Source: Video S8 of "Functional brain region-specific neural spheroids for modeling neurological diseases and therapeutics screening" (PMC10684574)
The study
The authors mix human iPSC-derived neurons and astrocytes in chosen ratios, let them aggregate into spheroids in round-bottom wells, and use calcium activity to compare compositions, disease models and drug treatments.

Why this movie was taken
It belongs to the Alzheimer's disease model. Two spheroids, shown side by side, are each made of GABAergic neurons engineered to carry APOE4/4, a genotype that raises Alzheimer's risk, plus astrocytes (single-neuron-type spheroids, 90% neurons and 10% astrocytes). Companion movies show wild-type GABAergic spheroids. After about 3 weeks in culture, spheroids were loaded for 2 h with Cal6, a dye that brightens when intracellular calcium rises (shown in grey). Live spinning-disk confocal, 20x water objective, one plane 55 µm above the well bottom, 37 °C; 1.6 frames per second, 480 frames, about 5 min, played at 21 frames per second. No drug is mentioned for this movie. How the left and right spheroids differ, if at all, is not stated. No scale bar or clock is visible.

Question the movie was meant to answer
What calcium activity, if any, do cells in APOE4 GABAergic spheroids show over time, and how does it relate between cells?

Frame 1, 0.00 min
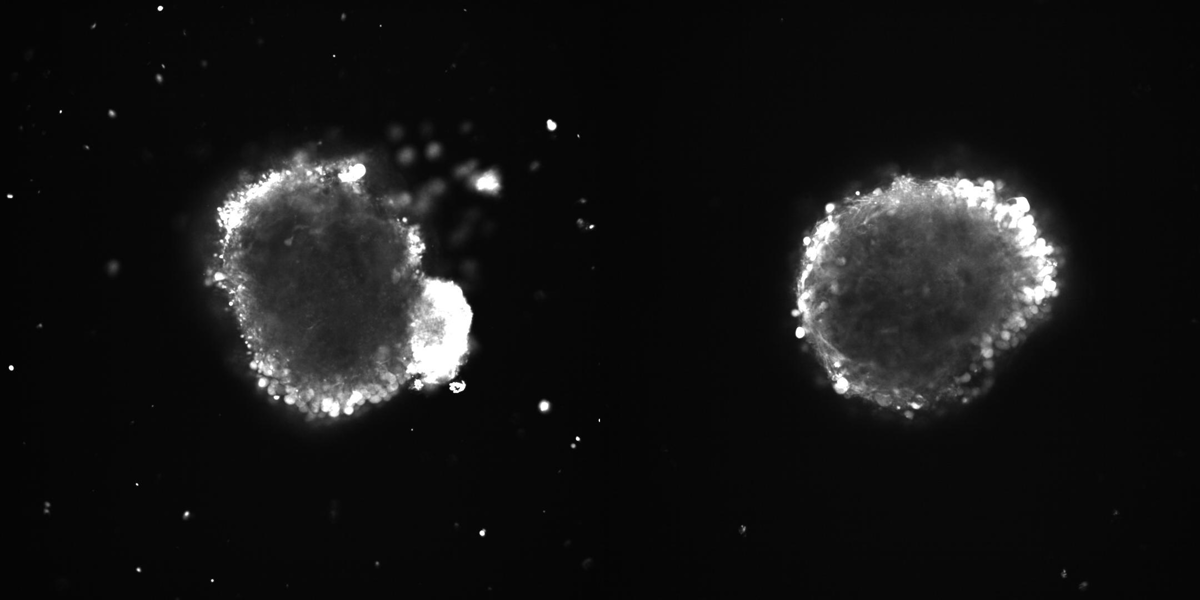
Each spheroid is a miniature tissue of APOE4/4 GABAergic neurons with about one astrocyte for every nine neurons. Neurons admit calcium through voltage-gated channels when they fire, whereas astrocytes mostly release it from internal stores, in slower waves. Cal6 reports both, so the recording asks which cells show transients and whether they fire together. GABA normally inhibits, but in immature neurons with high internal chloride it can depolarise, so an all-GABAergic network could still be active. APOE4, whose lipoprotein astrocytes mainly supply in brain, has been linked elsewhere to interneuron dysfunction and altered excitability.

At this instant, rounded somata at the rim of both spheroids hold strong Cal6 signal, while the core is dim and fibrous, with a few thin processes. That gradient probably reflects dye penetration and light scatter at this depth as much as lower calcium inside. The left spheroid carries a saturated lobe on its flank, perhaps a fused small aggregate or a cluster of damaged cells overloaded with calcium or dye; loose cells and debris around it suggest some shedding. The right spheroid is rounder and more intact. One frame gives only baseline brightness, so whether any cell is active must come from changes over time.

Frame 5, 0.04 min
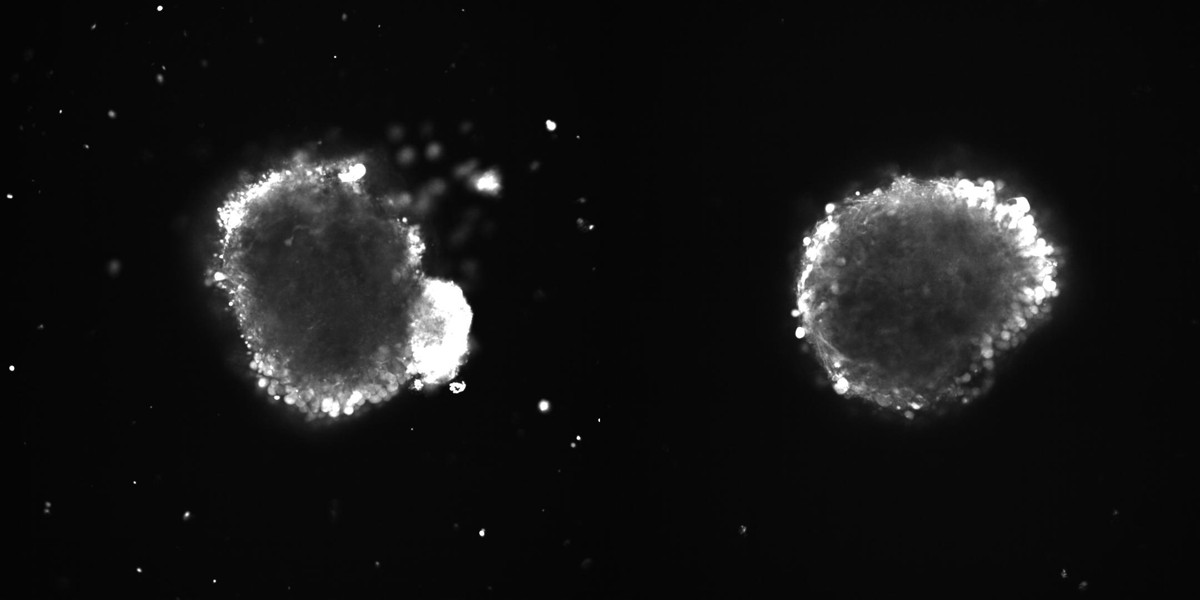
The right spheroid is probably coming down from a calcium rise that began before the recording. Over these 2.5 seconds the fibrous tissue beneath its upper and upper-right rim loses about 4 to 5% of its Cal6 signal, diffusely and without any single cell standing out. Calcium being pumped out of the cytosol and back into stores after shared activity would look like this. Early dye bleaching could look similar, but the left core does not dim over the same seconds, which makes a general loss less likely. Only a later rebound would separate the two.

The left spheroid produces no clear tissue-wide transient yet; its core and lower rim are steady or fractionally brighter. The steady bright rim does not prove silence: the brightest somata and the left spheroid's lobe are saturated, so further rises there would be hidden. The interval is also too short to judge infrequent neuronal bursts or slow astrocyte waves.

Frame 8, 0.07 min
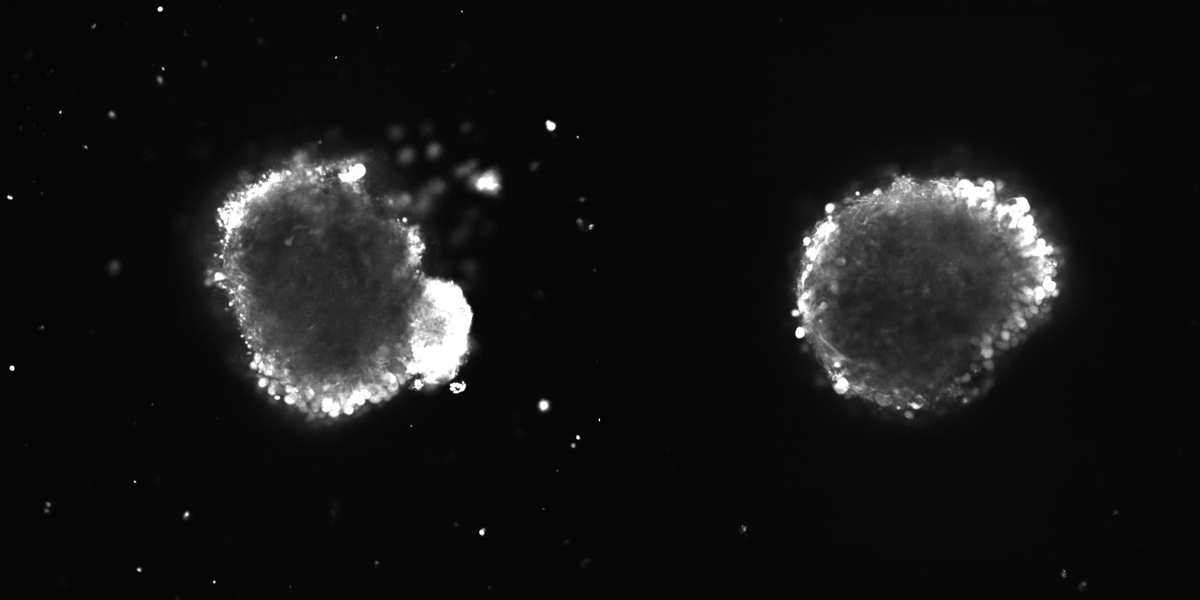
The left spheroid fires its first shared calcium rise. Within about two seconds, Cal6 signal climbs by roughly 17% in the tissue just inside its lower rim and by almost 10% across the dim core, and unsaturated somata along the lower rim brighten with it. Many cells or neurites are therefore raising calcium together. A synchronous burst of firing, with calcium entering through voltage-gated channels, fits a rise this fast and this widespread; an astrocyte wave would more often creep from cell to cell, and no moving front is resolved. Part of the core's rise may be light scattered inward from the active rim. The saturated side lobe shows no rise, though saturation could hide one.

The right spheroid does the opposite: beneath its upper and upper-right rim the signal falls by another 10%. Opposite changes in the two spheroids rule out a common lamp or camera fluctuation and fit separate networks, one starting a burst while the other clears calcium.

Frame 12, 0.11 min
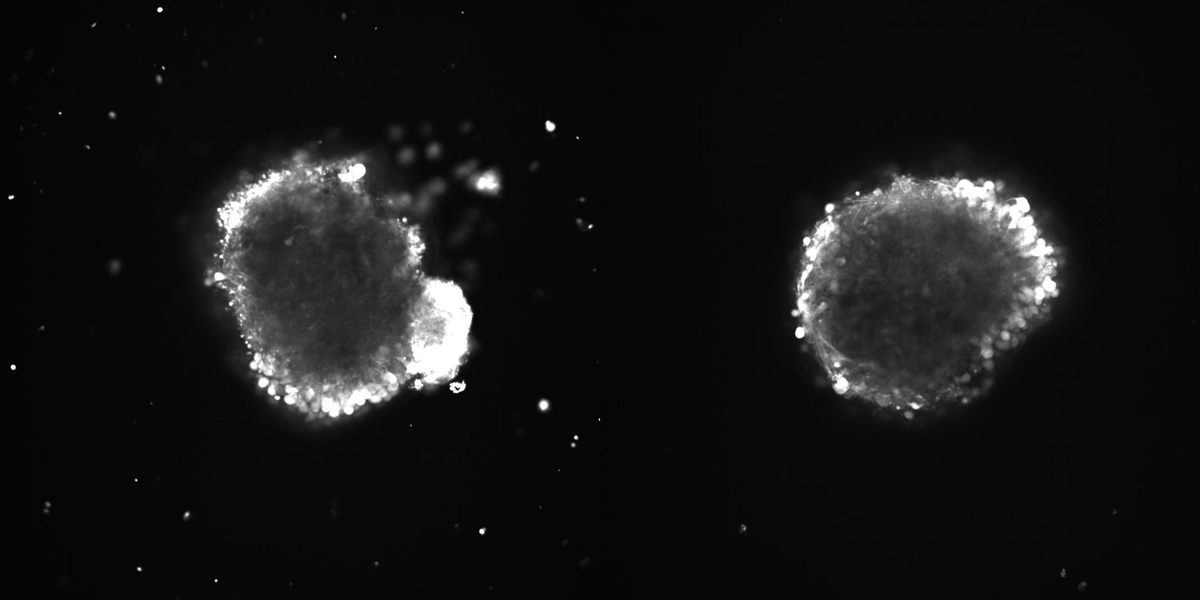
The two spheroids sit in opposite phases of calcium activity. The right one has finished clearing calcium: the tissue beneath its upper and upper-right rim levels off at its lowest value, about a fifth below where the recording began. As that diffuse signal falls, a bundle of fine processes along its lower-left margin stands out more clearly, but the fibres' own Cal6 signal does not change. They are neurites or astrocyte branches seen through less haze, not a local calcium event.

The left spheroid stays raised. Tissue inside its lower rim holds most of its gain for these two seconds instead of falling at once, which suggests that firing continues or that calcium is cleared slowly from many cells. A small faint soma on its outer margin is still brightening, so some cells join later than the bulk of the tissue. That delay could mean they are driven through a few connections from the burst, but one event cannot show it.

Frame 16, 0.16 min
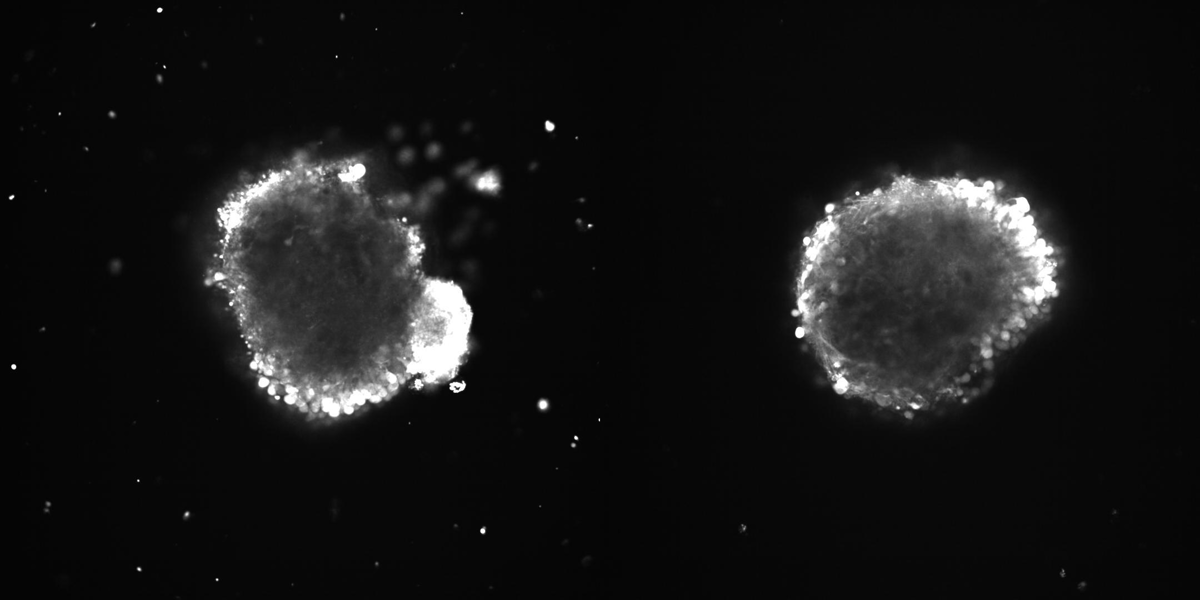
The right spheroid rebounds with a fast, multicellular calcium rise. From about 0.13 min, Cal6 signal climbs by about 25% within two seconds in the fibrous tissue beneath its upper-right rim, nearly as much beneath the upper rim, and by about 10% in the core. Somata along that rim also brighten and merge, though saturation hides how much. A small structure on the lower-right rim lights up too, while the lower-left margin changes little. The rebound supports reading the earlier decline as the end of a previous burst, not as bleaching.

Many cells or processes here are therefore raising calcium together. A burst of firing, with calcium entering neurites through voltage-gated channels, fits the shared onset. In a mostly GABAergic tissue this would imply that GABA is not silencing the network, perhaps because it still depolarises these young neurons. An astrocyte wave is less likely, since no front passes from cell to cell at this frame rate. The left spheroid meanwhile remains on the plateau of its own burst, so the two are not in step.

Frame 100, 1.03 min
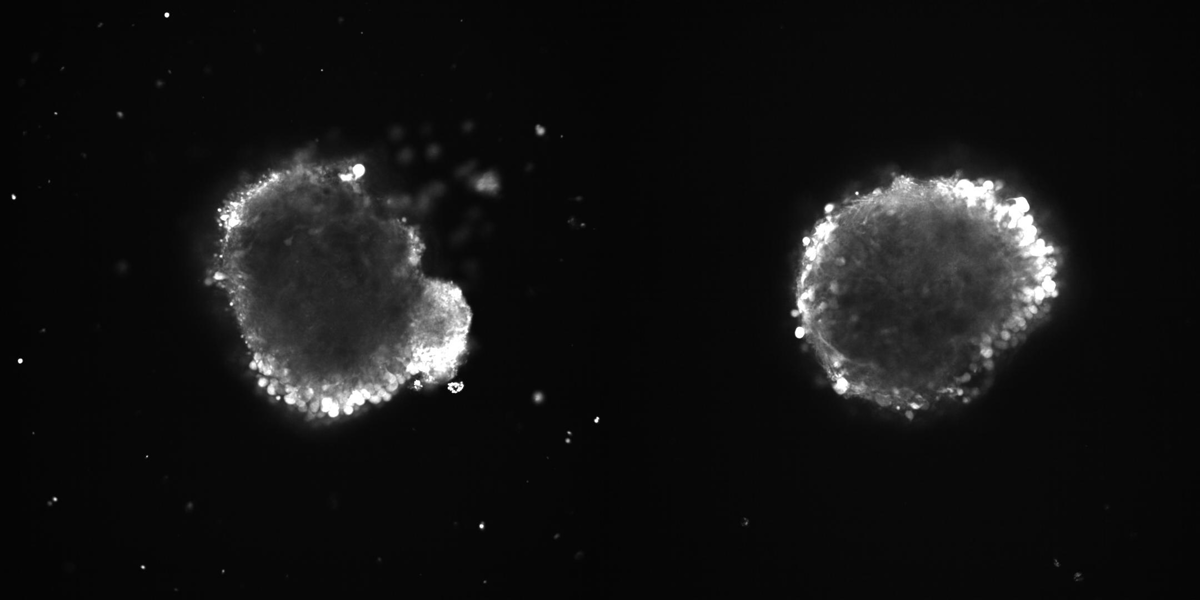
Both spheroids now show rhythmic network activity. In the right one, tissue beneath the upper and upper-right rim rises and falls five more times, starting near 0.30, 0.49, 0.66, 0.81 and 0.99 min, or about every 10 seconds. In the left one, the lower rim and core do so near 0.27, 0.51, 0.76 and 1.00 min, about every 14 to 15 seconds. Each rise takes roughly two to three seconds, lifts Cal6 signal by 16 to 22% in the most active tissue, then falls back over several seconds. Repeated calcium entry during bursts of firing, then clearance by pumps and exchangers, explains this better than a sustained elevation. The different rhythms suggest that each spheroid generates its own.

Participation varies. The structure on the right spheroid's lower-right rim responds strongly at first, falls silent between about 0.5 and 0.85 min, then resumes. The left spheroid's side lobe and granular upper-left rim only fade smoothly and show no burst, which fits damaged or disconnected cells; bleaching or dye leakage could cause the fading.

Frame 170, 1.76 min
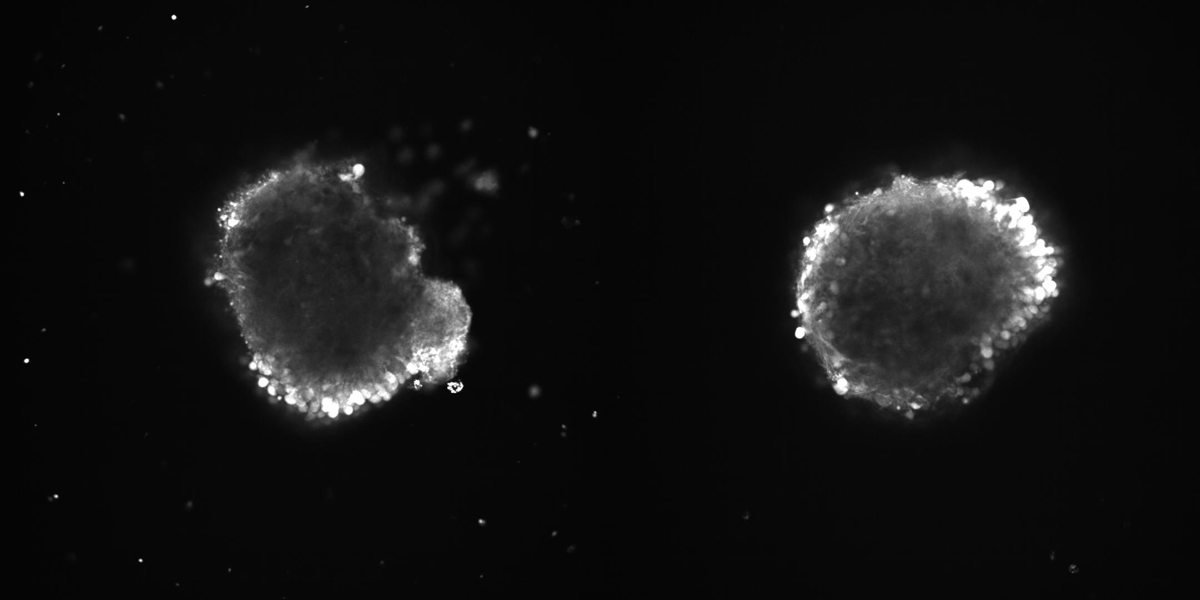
The shared bursts continue in both spheroids. The right interior and upper rim rise five times, beginning near 1.15, 1.30, 1.45, 1.58 and 1.72 min, so the interval has shortened to about 8 to 9 seconds. The left lower rim and core rise near 1.24, 1.48 and 1.68 min. Each event still lifts the active tissue by 13 to 21% and decays before the next, so calcium is repeatedly admitted and cleared. Coordinated neuronal firing remains the best explanation, although dye alone cannot exclude an astrocyte contribution.

Some cells keep their own time. A small soma on the left spheroid's outer margin, with a thin process running inward, recovers until about 1.24 min, then fires sharply four times, and only some of these coincide with the bursts around it. On the right spheroid's upper-left rim, one cell rises near 1.42 min and stays high for the rest of the interval, a slower time course that could be an astrocyte or a neuron held depolarised.

The left side lobe keeps fading smoothly without bursts, so it seems outside the active network.

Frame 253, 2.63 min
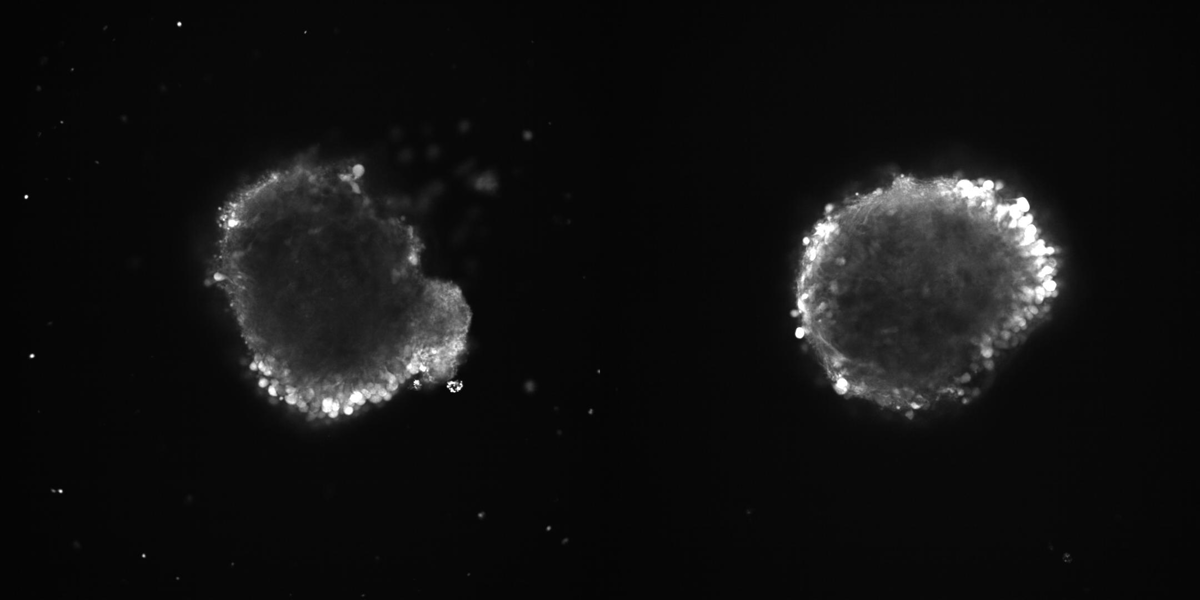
Network bursting persists, and in the left spheroid it becomes less regular. A weak burst near 1.82 min, less than half the usual size, is followed by a full and unusually prolonged one from about 1.95 min; the next comes only near 2.27 min, about 19 seconds later, and another near 2.46 min. Reduced recruitment after incomplete recovery, followed by a longer pause after a long burst, would fit a network whose synapses or excitability need time to recover, though this is a guess from one sequence. The right spheroid continues more evenly, with six rises about 8 to 9 seconds apart, mostly 12 to 17% in size.

The small left marginal soma keeps producing brief rises of its own, at about 1.82, 2.01, 2.11, 2.28, 2.44 and 2.52 min, only partly in step with its network.

Loss of Cal6 signal now also separates somata along the left lower rim that saturation had merged, and the bulbous cell at its upper rim and the side lobe dim without transients. Bleaching could explain much of this, with dye leakage possibly adding to it in the lobe.

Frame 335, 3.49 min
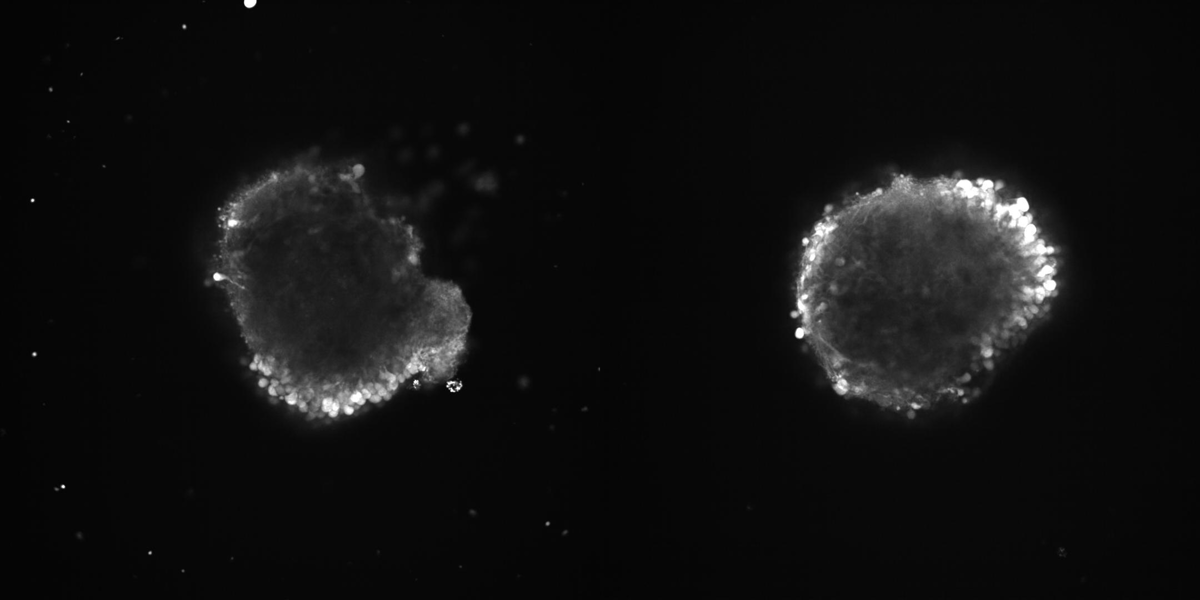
Both networks keep bursting, and individual cells differ in how they follow. The left lower rim and core rise near 2.65, 2.88, 3.08 and 3.29 min, and the right interior near 2.73, 2.89, 3.07, 3.22 and 3.36 min, by about 11 to 16% each time. One left rim soma beside the lobe swings by about a third with each burst, so the shared signal includes cell bodies as well as neuropil or scattered haze.

The small soma on the left margin is active on a partly independent schedule. It recovers to a low level by about 3.07 min, then rises repeatedly, near 3.10, 3.16, 3.33, 3.41 and 3.47 min, and the thin process running inward brightens with it. Each rise takes about a second and decays over several, which suits a firing neuron better than an astrocyte or a cell overloading with calcium.

A rounded soma at the right spheroid's lower-left rim drops between 3.1 and 3.3 min and does not recover. No neighbour follows, so this is a change in that cell, perhaps calcium recovery from a high level or loss of dye.

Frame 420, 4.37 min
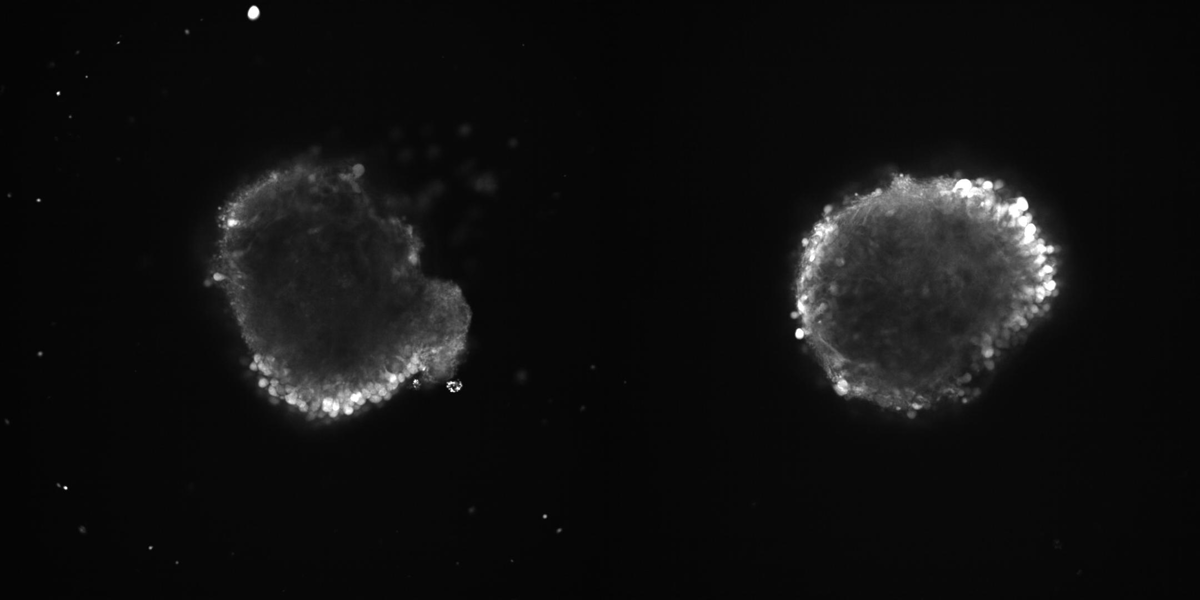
The left marginal neuron-like cell keeps cycling its calcium. It rises about every 5 to 10 seconds, near 3.55, 3.72, 3.85, 3.96, 4.05, 4.14 and 4.26 min, each time with its inward process, and by 4.37 min it is simply between events. Repeated full recovery argues against irreversible calcium overload and against dye loss from a failing membrane: pumps and exchangers clear each load.

Around it the left network bursts near 3.49, 3.67, 3.82, 4.08 and 4.25 min. The right network bursts near 3.55, 3.68 and 3.85 min, lingers at a weak, uneven plateau around 4.0 min, and produces its next clear rises only near 4.16 and 4.34 min, a gap of about 19 seconds. Synchrony there probably weakened for one cycle while some cells kept firing, because the structure on its lower-right rim still rose near 3.97 min before going quiet. Its fading in this interval is therefore one of its silent spells. Bursts are smaller than in the first minute, about 10 to 14%, which could mean weaker firing or dye loss against a constant background.

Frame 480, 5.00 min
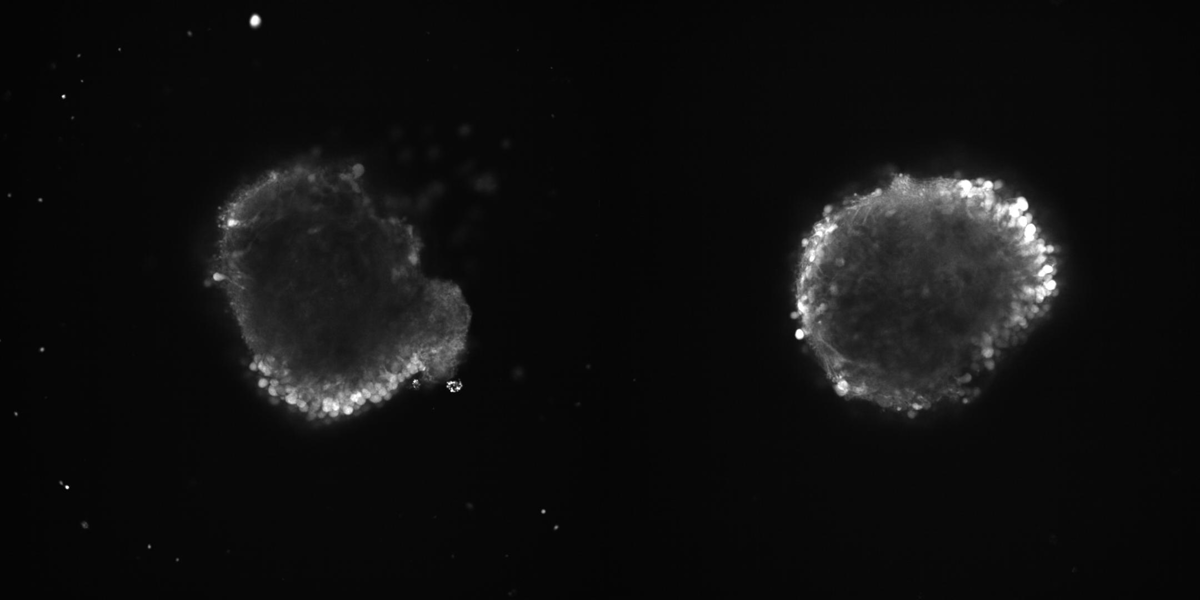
Both networks are still bursting when the recording ends. The left lower rim and core rise near 4.43, 4.61 and 4.82 min, about 11 to 12 seconds apart, and the right interior near 4.52, 4.66 and 4.84 min, about 8 to 11 seconds apart. The rises are now 7 to 13%, roughly half their early size. Firing may have weakened, or the dye signal may have fallen relative to unchanging background.

The left marginal soma and its process fire about six more times, most recently near 4.94 min, and are decaying again in the last frames. Its sharp rises and decay over seconds still favour a neuron. A rounded soma at the right spheroid's upper rim dims near 4.64 and 4.84 min but recovers in between, so it is following burst troughs and not clearing calcium on its own.

Over five minutes these APOE4 spheroids therefore show rhythmic, synchronous activity within each network, with some cells joining intermittently or on their own schedule. The left lobe stays without bursts to the end. One movie of one genotype cannot attribute any of this to APOE4.

